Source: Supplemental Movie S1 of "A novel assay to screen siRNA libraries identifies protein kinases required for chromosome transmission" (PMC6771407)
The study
The authors build an imaging assay in human HT1080 fibrosarcoma cells to find genes needed for chromosome transmission. A nonessential human artificial chromosome carries two short-lived GFP fusions, so that loss of the chromosome can be read from GFP fluorescence after siRNA knockdown.

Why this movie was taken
It is part of the basic description of the two reporters, each expressed alone. Cells stably express GFP fused to amino acids 30–120 of CDT1, or GFP fused to amino acids 1–110 of geminin (GMNN); both are cell-cycle marker proteins. No siRNA is used. There are two side-by-side panels, apparently one per reporter line; they are not labelled, so which is which is unsure. Green is GFP, merged with transmitted light (grey). Confocal, 20x objective, stated interval 15 min. The clock, printed in the right panel, runs from about 11 h 6 min to 2 days 13 h 28 min; whether it also applies to the left panel is unsure. Scale bar 50 µm (right panel).

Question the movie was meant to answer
How does the green signal of each reporter behave as cells go through the cell cycle and divide?

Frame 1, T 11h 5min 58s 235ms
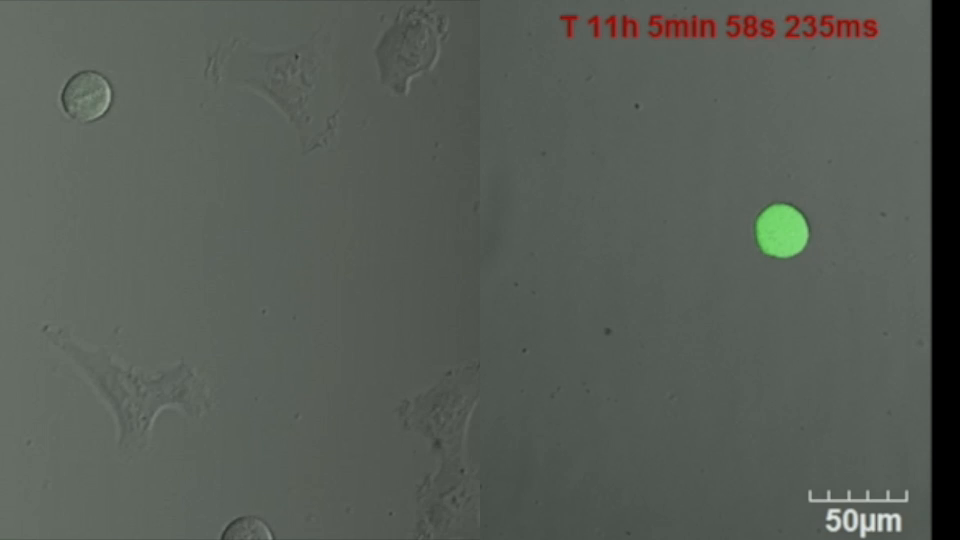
These human fibrosarcoma cells each carry a GFP reporter whose level depends on when ubiquitin ligases send it for destruction. In other work, the CDT1 fragment (30–120) is degraded through SCF-Skp2 once S phase begins, so it builds up mainly in G1. The geminin fragment (1–110) works in the opposite way: it accumulates through S, G2 and early mitosis, then APC/C destroys it from late mitosis through G1. The movie asks whether each reporter rises and falls on this schedule as cells divide.

The cell in the right panel is full of reporter and rounded up, about 27 µm across. GFP fills the whole cell with no separate nucleus, as expected if the nuclear envelope has broken down in mitosis, although rounding alone does not prove division. High GFP in a probably mitotic cell suggests the geminin reporter before APC/C clears it.

In the left panel, a round cell has only faint GFP and a bar across its middle, probably a metaphase plate, while spread, adherent neighbours, evidently in interphase, show almost none. That would fit the CDT1 reporter after S-phase degradation, but weak expression is also possible. The panel identities remain provisional until the cells divide and the signal changes.

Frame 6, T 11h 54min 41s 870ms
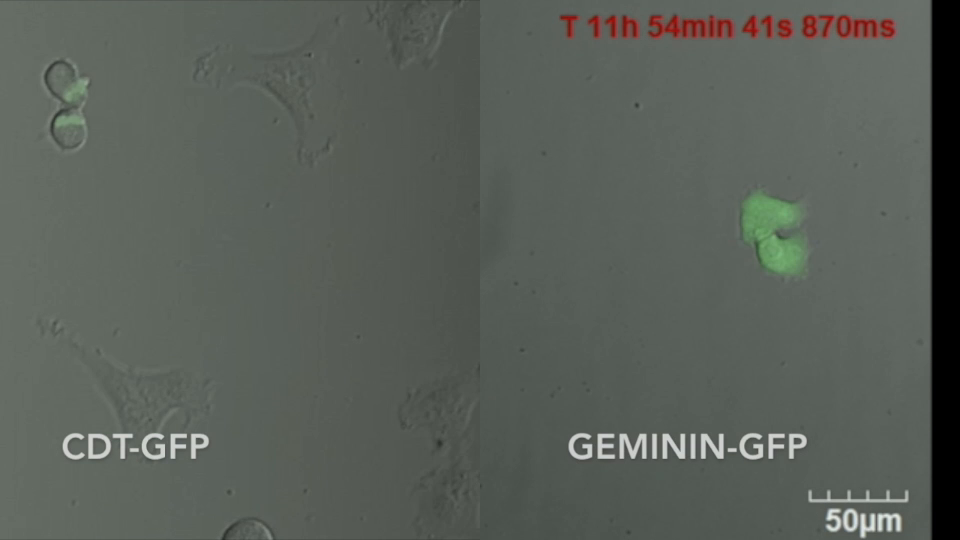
The panel labels now confirm the provisional identities, and both mitotic cells divide. The geminin cell stays round and bright through 11 h 38 min, becoming only slightly oval. One 16-min step later it is two joined daughters, already flattening and extending fine edge protrusions. Their GFP looks about half as bright, but it covers nearly twice the area, and the total over the pair is within about 5% of the mother's. Spreading therefore explains most of this dimming. APC/C, which in other work targets the geminin fragment from late mitosis, may only be starting, although a capped display or a thin optical section could hide some early loss.

The CDT1 cell's bar was indeed a metaphase plate: the cell cleaves into two blebbing daughters, which then smooth into rounded cells. GFP becomes brighter locally, as a band or patch in each daughter on the side near its sister. Reporter may be starting to accumulate or concentrate as G1 begins, but these shapes are not convincingly nuclei, and movement between scans could distort them.

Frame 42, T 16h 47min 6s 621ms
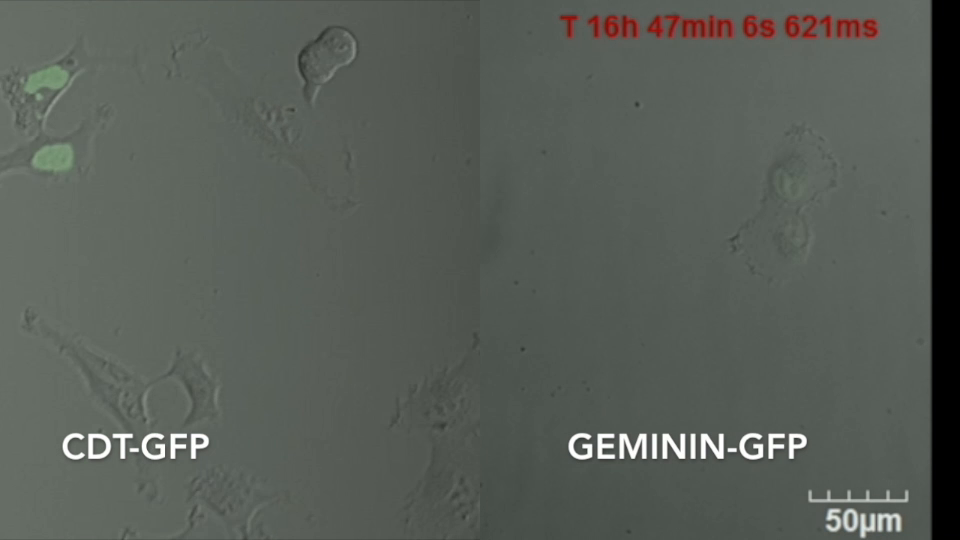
The two reporters now move in opposite directions, as expected for daughters passing through G1. In the geminin pair, total GFP falls to about a third by 12 h 10 min and reaches background by 12 h 43 min, within 49 min of the last bright view. That loss is too complete to be explained by flattening, so it supports APC/C-driven destruction soon after cleavage. The flattened pair then stays dark for over 3 h, until faint GFP appears in the nuclei from about 16 h, clearest in one daughter. APC/C-Cdh1 is probably shutting off near S-phase entry, letting new reporter survive, but a signal this weak needs later frames to confirm it.

The CDT1 daughters spread and steadily gain GFP, which now fills well-defined nuclei. This supports the earlier patches being reforming nuclei, with reporter stable while SCF-Skp2 activity is low. One nucleus is lobed with a small bright body beside it, possibly a micronucleus. The neighbours stay dark, including one that rounds up by 16 h 14 min and is already pinching in two at 16 h 47 min; they may be outside G1 or simply express little reporter.

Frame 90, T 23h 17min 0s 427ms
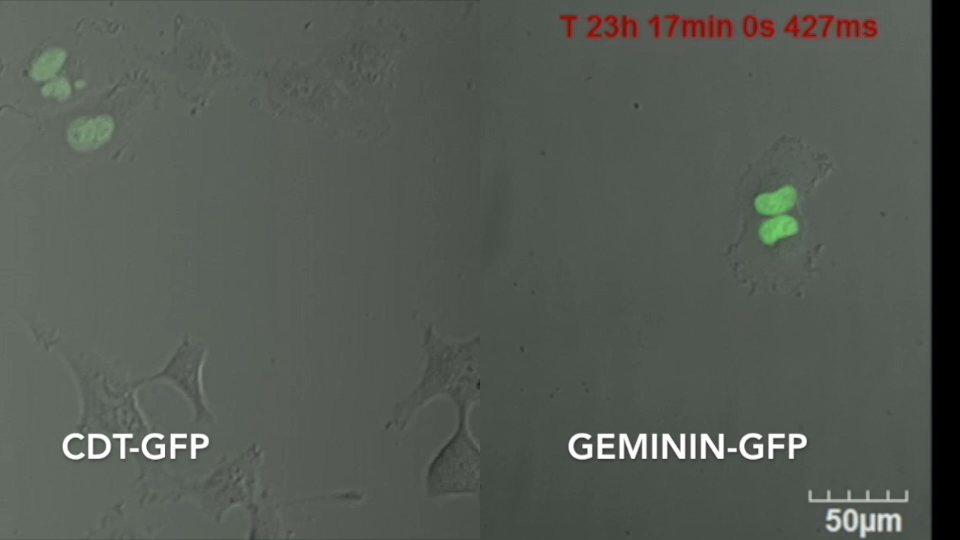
The geminin daughters are rebuilding their reporter, which confirms the faint return suspected earlier. GFP is clear in both nuclei by 17 h 52 min, then climbs gradually and nearly in step to its brightest at 23 h 17 min. This fits APC/C-Cdh1 switching off around S-phase entry, so newly made reporter survives through S and perhaps into G2. Its nuclear confinement fits an intact envelope; the pair stays flat, with no sign of mitosis.

The CDT1 daughters begin to differ. The smooth nucleus, steady until about 22 h 30 min, has lost roughly a sixth of its GFP by 23 h 17 min and shows dark, probably nucleolar, patches. It has not widened, so thinning is an unlikely cause; SCF-Skp2 clearance may be starting, about 11 h after division, though a focus shift is possible until the loss continues. The lobed sister, with small GFP-positive fragments nearby, keeps its GFP and is probably still in G1. The fragments support a segregation error; whether this delays the cycle is a guess.

A dark neighbour rounds up by 21 h 7 min, blebs violently and by 22 h 28 min is two cells lying end to end, so it has divided. No GFP follows, which favours low expression over cycle phase.

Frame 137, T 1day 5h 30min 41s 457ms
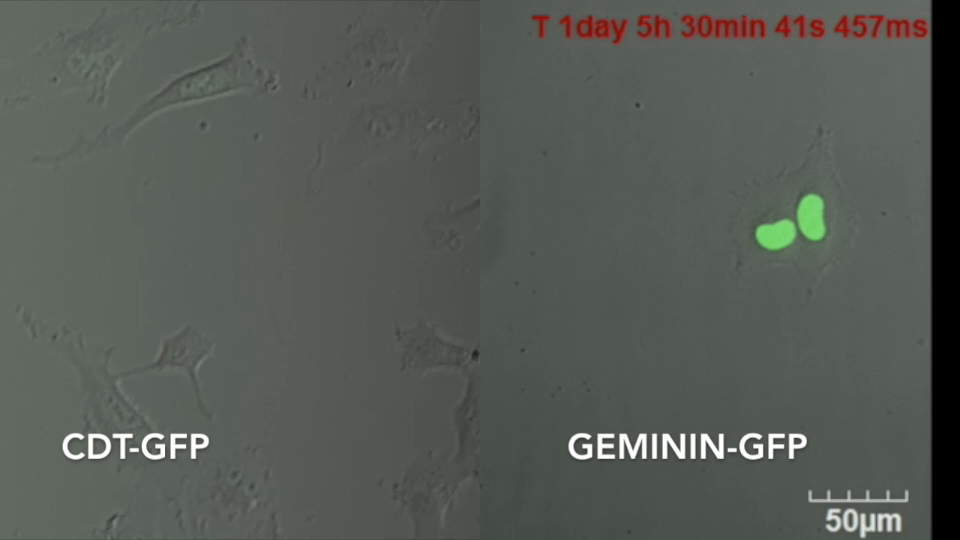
The CDT1 daughters now destroy their reporter, one after the other. The smooth nucleus continues the fading that began near 22 h 30 min: about half its GFP is left at 1 day 0 h 22 min and only a trace at 1 h 10 min. Its lobed sister holds steady until about 0 h 40 min, falls to half by 2 h and loses its last trace by about 3 h 40 min. Both cells stay spread, so this is not mitosis; it fits SCF-Skp2 targeting the fragment around S-phase entry, after roughly 11 and 13 h in G1. The later loss in one sister could reflect its abnormal nucleus, but a single pair cannot show that. By 5 h 30 min the smooth-nucleus cell, now drawn into a thicker spindle, again shows a faint nuclear glow, probably the first returning reporter.

The geminin nuclei grow brighter until about 1 h, then look uniformly filled, where display saturation may hide further rise. Continued accumulation fits S or G2, with APC/C still off. The nuclei touch and swing around each other, as expected for two flat sister cells that overlap, although no boundary is visible between them here.

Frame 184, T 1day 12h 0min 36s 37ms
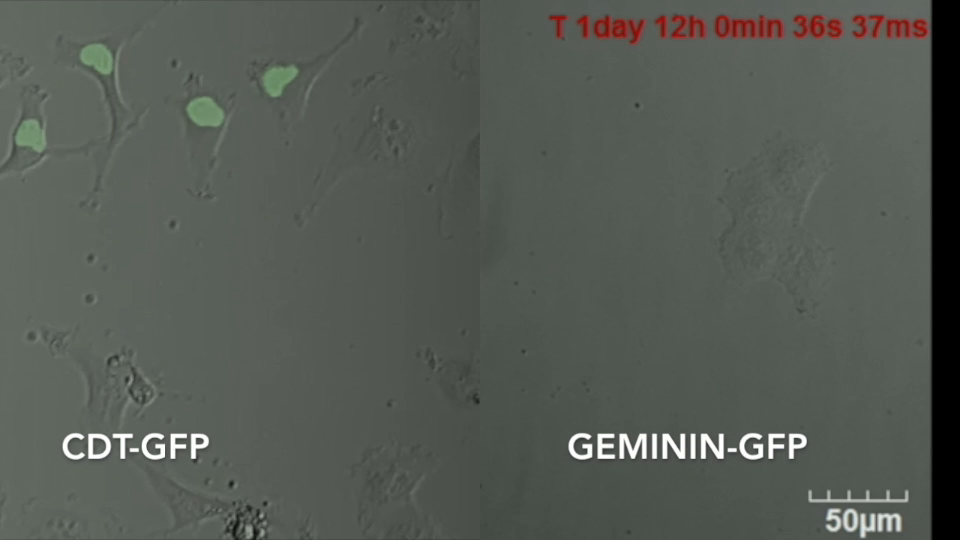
Both reporter lines go through a second mitosis, about 19–20 h after the first if the clock applies to both panels. The geminin sisters divide one after the other, each on its own destruction schedule. The first rounds by 1 day 6 h 19 min, with GFP throughout the cell, while its neighbour keeps a bright, intact nucleus; it probably looks dimmer because envelope breakdown spreads nuclear reporter through the cytoplasm. It cleaves by 7 h 41 min, and its daughters are dark by 8 h 13 min while the second cell, rounded since about 6 h 52 min, is still full of GFP. That cell cleaves by 8 h 29 min, and all four are dark from 9 h 2 min. Reporter therefore survives through the rounded stage and vanishes within about half an hour of cleavage, as expected for APC/C activated separately in each cell and kept active into G1.

The CDT1 cells strengthen their faint GFP before rounding, so accumulation begins before division, perhaps as SCF-Skp2 targeting weakens late in the cycle. Both are round with GFP throughout by 7 h 24 min and cleaved by 7 h 57 min. GFP then gathers into four nuclei, persisting to 12 h. The earlier nuclear abnormality did not prevent division, and some new nuclei are again lobed or notched. Two dark neighbours collapse into granular, shrunken masses from about 9 h 30 min and do not respread, probably dying.

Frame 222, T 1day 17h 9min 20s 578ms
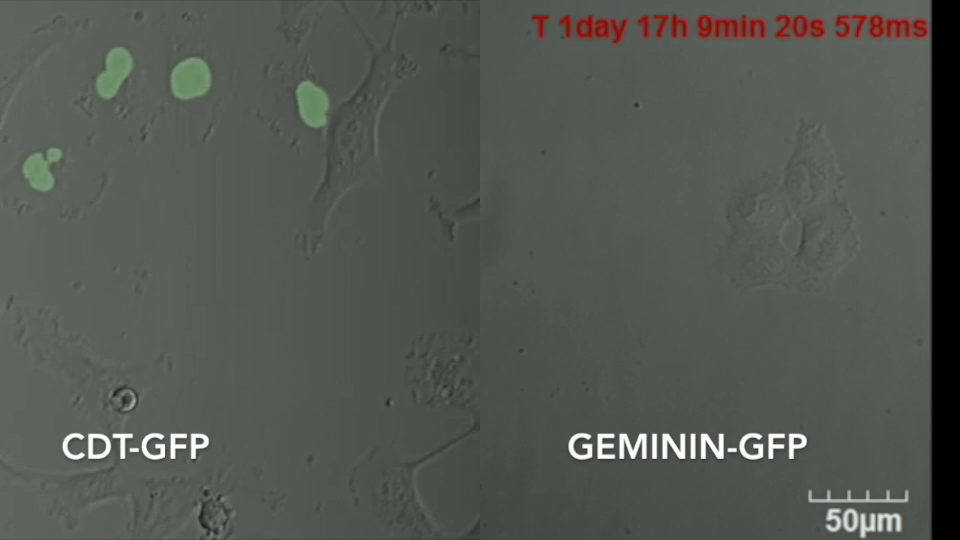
Both families appear to stay in G1, and the two reporters remain opposites. All four CDT1 cells keep strong nuclear GFP about 9 h after division, with no loss, so SCF-Skp2 has probably not begun clearing the fragment. That is not unusually late: their mother cells held full GFP for about 11 and 13 h.

The geminin cells stay dark for about 8 h, spreading and shifting around a small gap, with intact nuclei visible in transmitted light. Their mothers regained faint signal after about 4 h, so APC/C-Cdh1 is probably staying active through a longer G1. Natural variation, crowding or light stress could explain this, but one family cannot decide.

The CDT1 nuclei also change shape. One becomes nearly round as its elongated cell flattens, probably because cytoskeletal squeezing eases. Another stays dumbbell-shaped, and a third's side lobe narrows into a nearly separate small body. These two misshapen nuclei are sisters, born from the cell with the lobed nucleus, so the abnormality persists in that branch of the family. The side body could be a nuclear bleb or a micronucleus left by missegregation; a thin connection could be out of focus.

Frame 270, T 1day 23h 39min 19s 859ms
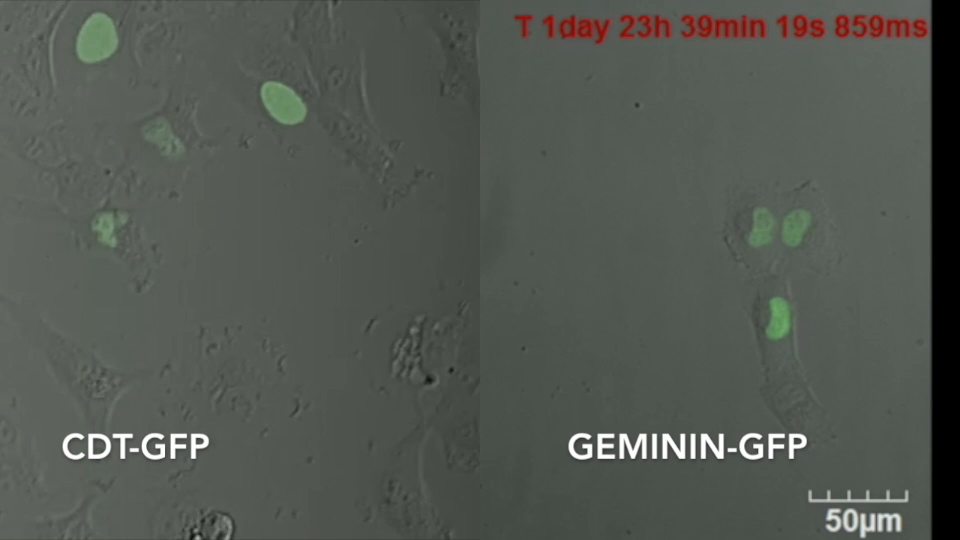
Both families now begin leaving G1, and the reporters switch in opposite directions. One geminin nucleus regains faint GFP by about 19 h and two more between 20 h 8 min and 20 h 41 min; all three then brighten. APC/C-Cdh1 has probably shut off around S-phase entry, after roughly 11–13 h in G1; in other work geminin signal can lag S-phase entry slightly [PMC11564245]. A fourth cell at the end of the chain is still dark, so this generation is less synchronous.

The dumbbell-shaped CDT1 nucleus starts to fade near 22 h and has lost about half its GFP by 23 h 7 min; the lobed nucleus and its small side body follow about an hour later. Both cells stay spread, which again fits SCF-Skp2 destruction in early S. The two smoother nuclei stay bright, probably still in G1. The two fading cells are sisters and so are the two bright ones, so timing may follow what each pair inherited from its mother. Misshapen nuclei going first weakens my idea that nuclear abnormality delays S phase.

A dark neighbour appears as two rounded, adjoining cells at 21 h 29 min, probably just divided, yet no GFP follows, again suggesting low expression.

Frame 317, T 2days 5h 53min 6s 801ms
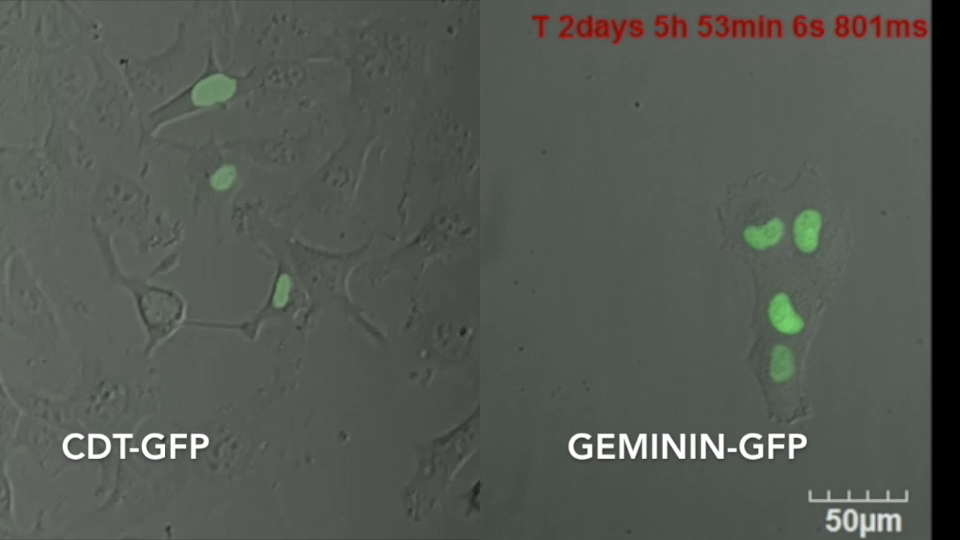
All four geminin cells have now rebuilt their reporter. The last dark sister shows faint nuclear GFP by 2 days 0 h 28 min, about 4–5 h behind the others, then climbs steadily as its siblings brighten. APC/C-Cdh1 has therefore probably shut off in each cell separately. All stay flat with intact nuclei, so they are likely in S or G2.

The two misshapen CDT1 nuclei finish losing their reporter by 1 h 49 min, while the smooth nuclei stay bright; one later moves out of view. A cell that is probably the dumbbell sister draws into a spindle with faint nuclear GFP returning by 4 h, rounds with GFP throughout by 4 h 31 min and cleaves into two blebbing daughters by 5 h 4 min. One scan later each holds a small, compact, bright nucleus, and the pair crawls to some 60 µm apart. Mitosis thus follows the start of fading by about 7 h, much as in its mother's generation. By 5 h 53 min another cell, probably the lobed sister, is contracting with faint GFP.

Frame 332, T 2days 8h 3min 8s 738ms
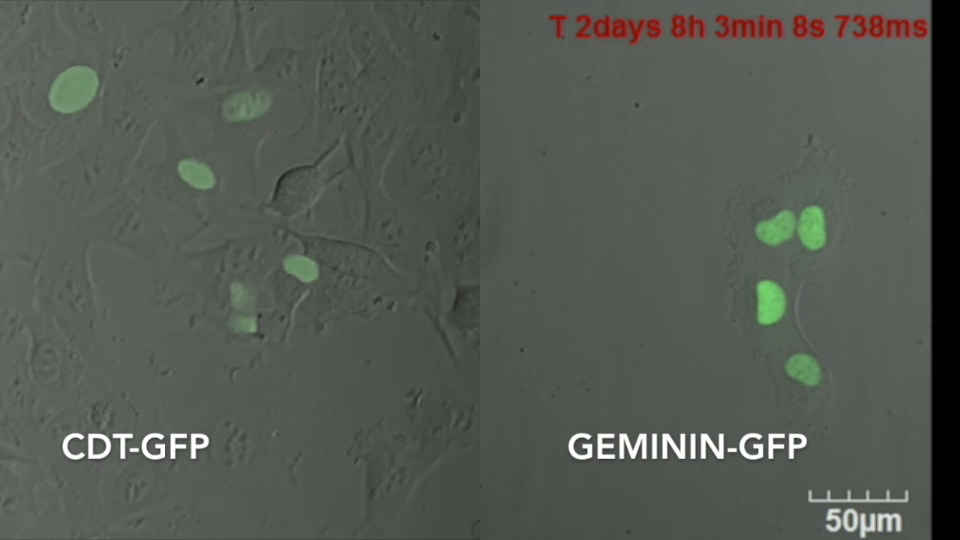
The second of the two CDT1 cells that cleared its reporter in S phase now divides. It rounds up with weak GFP throughout by 2 days 6 h 9 min and cleaves by 6 h 58 min. One frame later, GFP is concentrated on the side of each daughter facing its sister, and by 7 h 30 min it sits in small, compact bodies. Such a quick gathering suggests import into reforming nuclei more than new synthesis. Both cells descended from the lobed-nucleus mother have now divided, each about 7 h after fading began, so the misshapen nuclei did not block the cycle.

One smooth nucleus stays bright until about 7 h, then turns patchy and clearly dim by 8 h 3 min while its cell remains spread. SCF-Skp2 clearance has probably begun, after roughly 23 h in G1. A large, bright nucleus moving into view may be its smooth sister, still in G1, so G1 length varies widely within one family.

The geminin nuclei stay intact and bright, the late one still dimmest, consistent with S or G2.

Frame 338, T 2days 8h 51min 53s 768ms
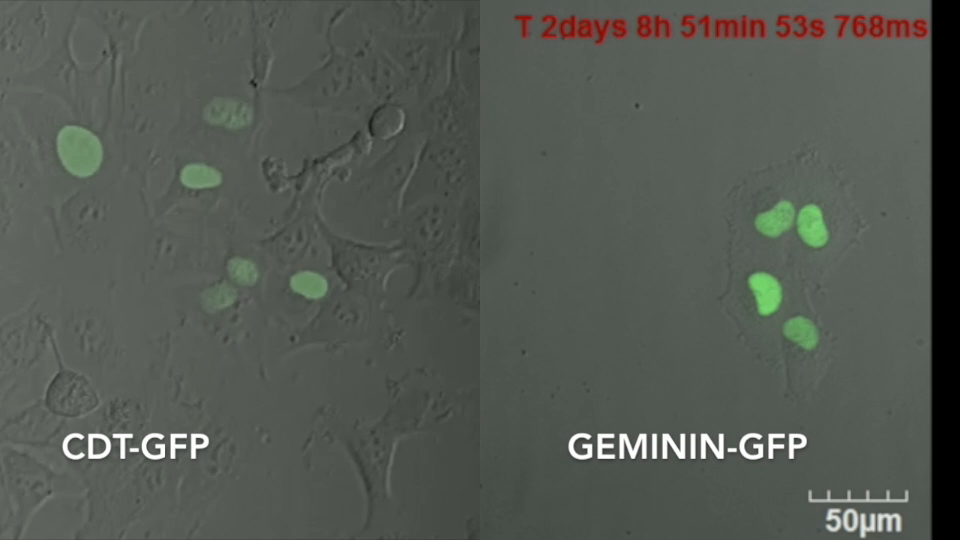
The CDT1 cell that left G1 last keeps clearing its reporter: its nucleus dims further and dark patches, probably nucleoli, stand out, while the cell stays spread. This supports SCF-Skp2 destruction at S-phase entry, although some GFP still remains. In contrast, the first pair of compact daughter nuclei and the large smooth nucleus hold their GFP, as expected in G1.

The newest daughters' nuclei round out and become mottled, and one grows fainter. Having only just divided, they are unlikely to be in S phase; nuclear swelling, which dilutes the imported reporter, or a shift in focus is more likely.

A dark neighbour finishes rounding by 8 h 19 min and is two joined spheres one frame later, so it has divided. By 8 h 51 min one daughter is still round, while a ragged, blebbed strand occupies the other's place; this could be blebbing respreading or damage. GFP remains absent.

The geminin nuclei stay intact and bright, with no mitosis. The late, dimmer cell's nucleus moves about 20 µm toward its siblings as the gap beside them narrows.

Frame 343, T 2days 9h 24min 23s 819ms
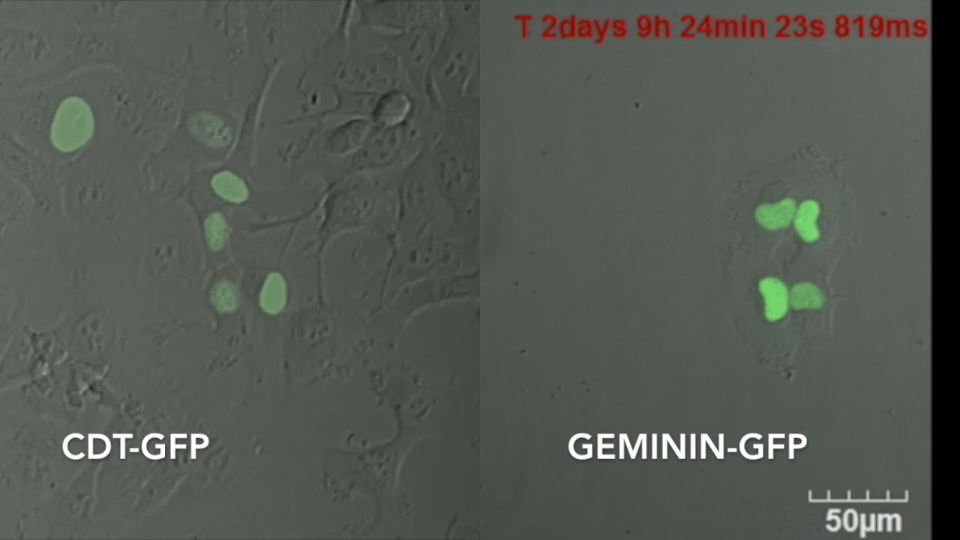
The newest CDT1 daughters settle into G1: their mottled nuclei move apart and both keep GFP, and the fainter one recovers. That argues against early reporter destruction and favours swelling or a focus shift. The first pair and the large smooth nucleus also hold their reporter. The spread S-phase cell keeps only faint GFP with dark, probably nucleolar, patches, so clearance is slow or incomplete.

A second dark neighbour rounds, cleaves into two spheres, then becomes a ragged, blebbing mass. The earlier ragged strand has meanwhile given way to a smooth pair, one member now respreading. Violent blebbing is therefore probably cortical contraction around division, not damage. Neither pair gains GFP.

The late geminin nucleus moves about another 20 µm to touch a brighter sibling. All four remain intact, consistent with S or G2 and APC/C still off.

The CDT1 panel advances slightly more often than the clock, about every 15 rather than 16 min of clock time. That is the stated interval, so my CDT1 durations are probably right, and at worst about 8% too short.

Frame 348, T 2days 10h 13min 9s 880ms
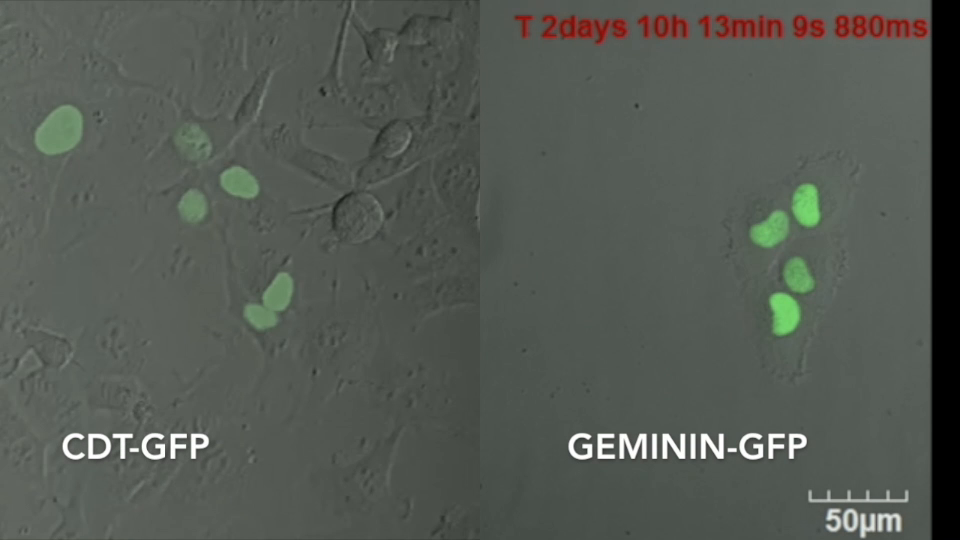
Both reporters hold while the cells move and, outside the labelled families, divide. The newest CDT1 daughters move further into G1: their mottled nuclei become smoother and slightly brighter. That supports the earlier dimming being swelling or a focus shift, and probably adds newly made reporter while SCF-Skp2 is low. They have crawled apart, each ending beside a brighter nucleus of the first pair. The S-phase cell's faint nucleus flickers between scans but never fully clears, so degradation there is slow or leaves a residue.

A dark neighbour withdraws its edges into a sphere, leaving thin retraction fibres, probably for mitosis, though it has not cleaved. Another rounded neighbour nearby becomes small and ragged, perhaps through division or blebbing. The earlier blebbing mass is flattening again, so it survived. None gains GFP.

The late geminin nucleus swings around its bright sibling and separates, while the upper two nuclei also part. The group elongates, but all four nuclei stay intact and bright, the late one still dimmest. This is migration and nuclear repositioning, with no sign of mitotic entry or APC/C activation.

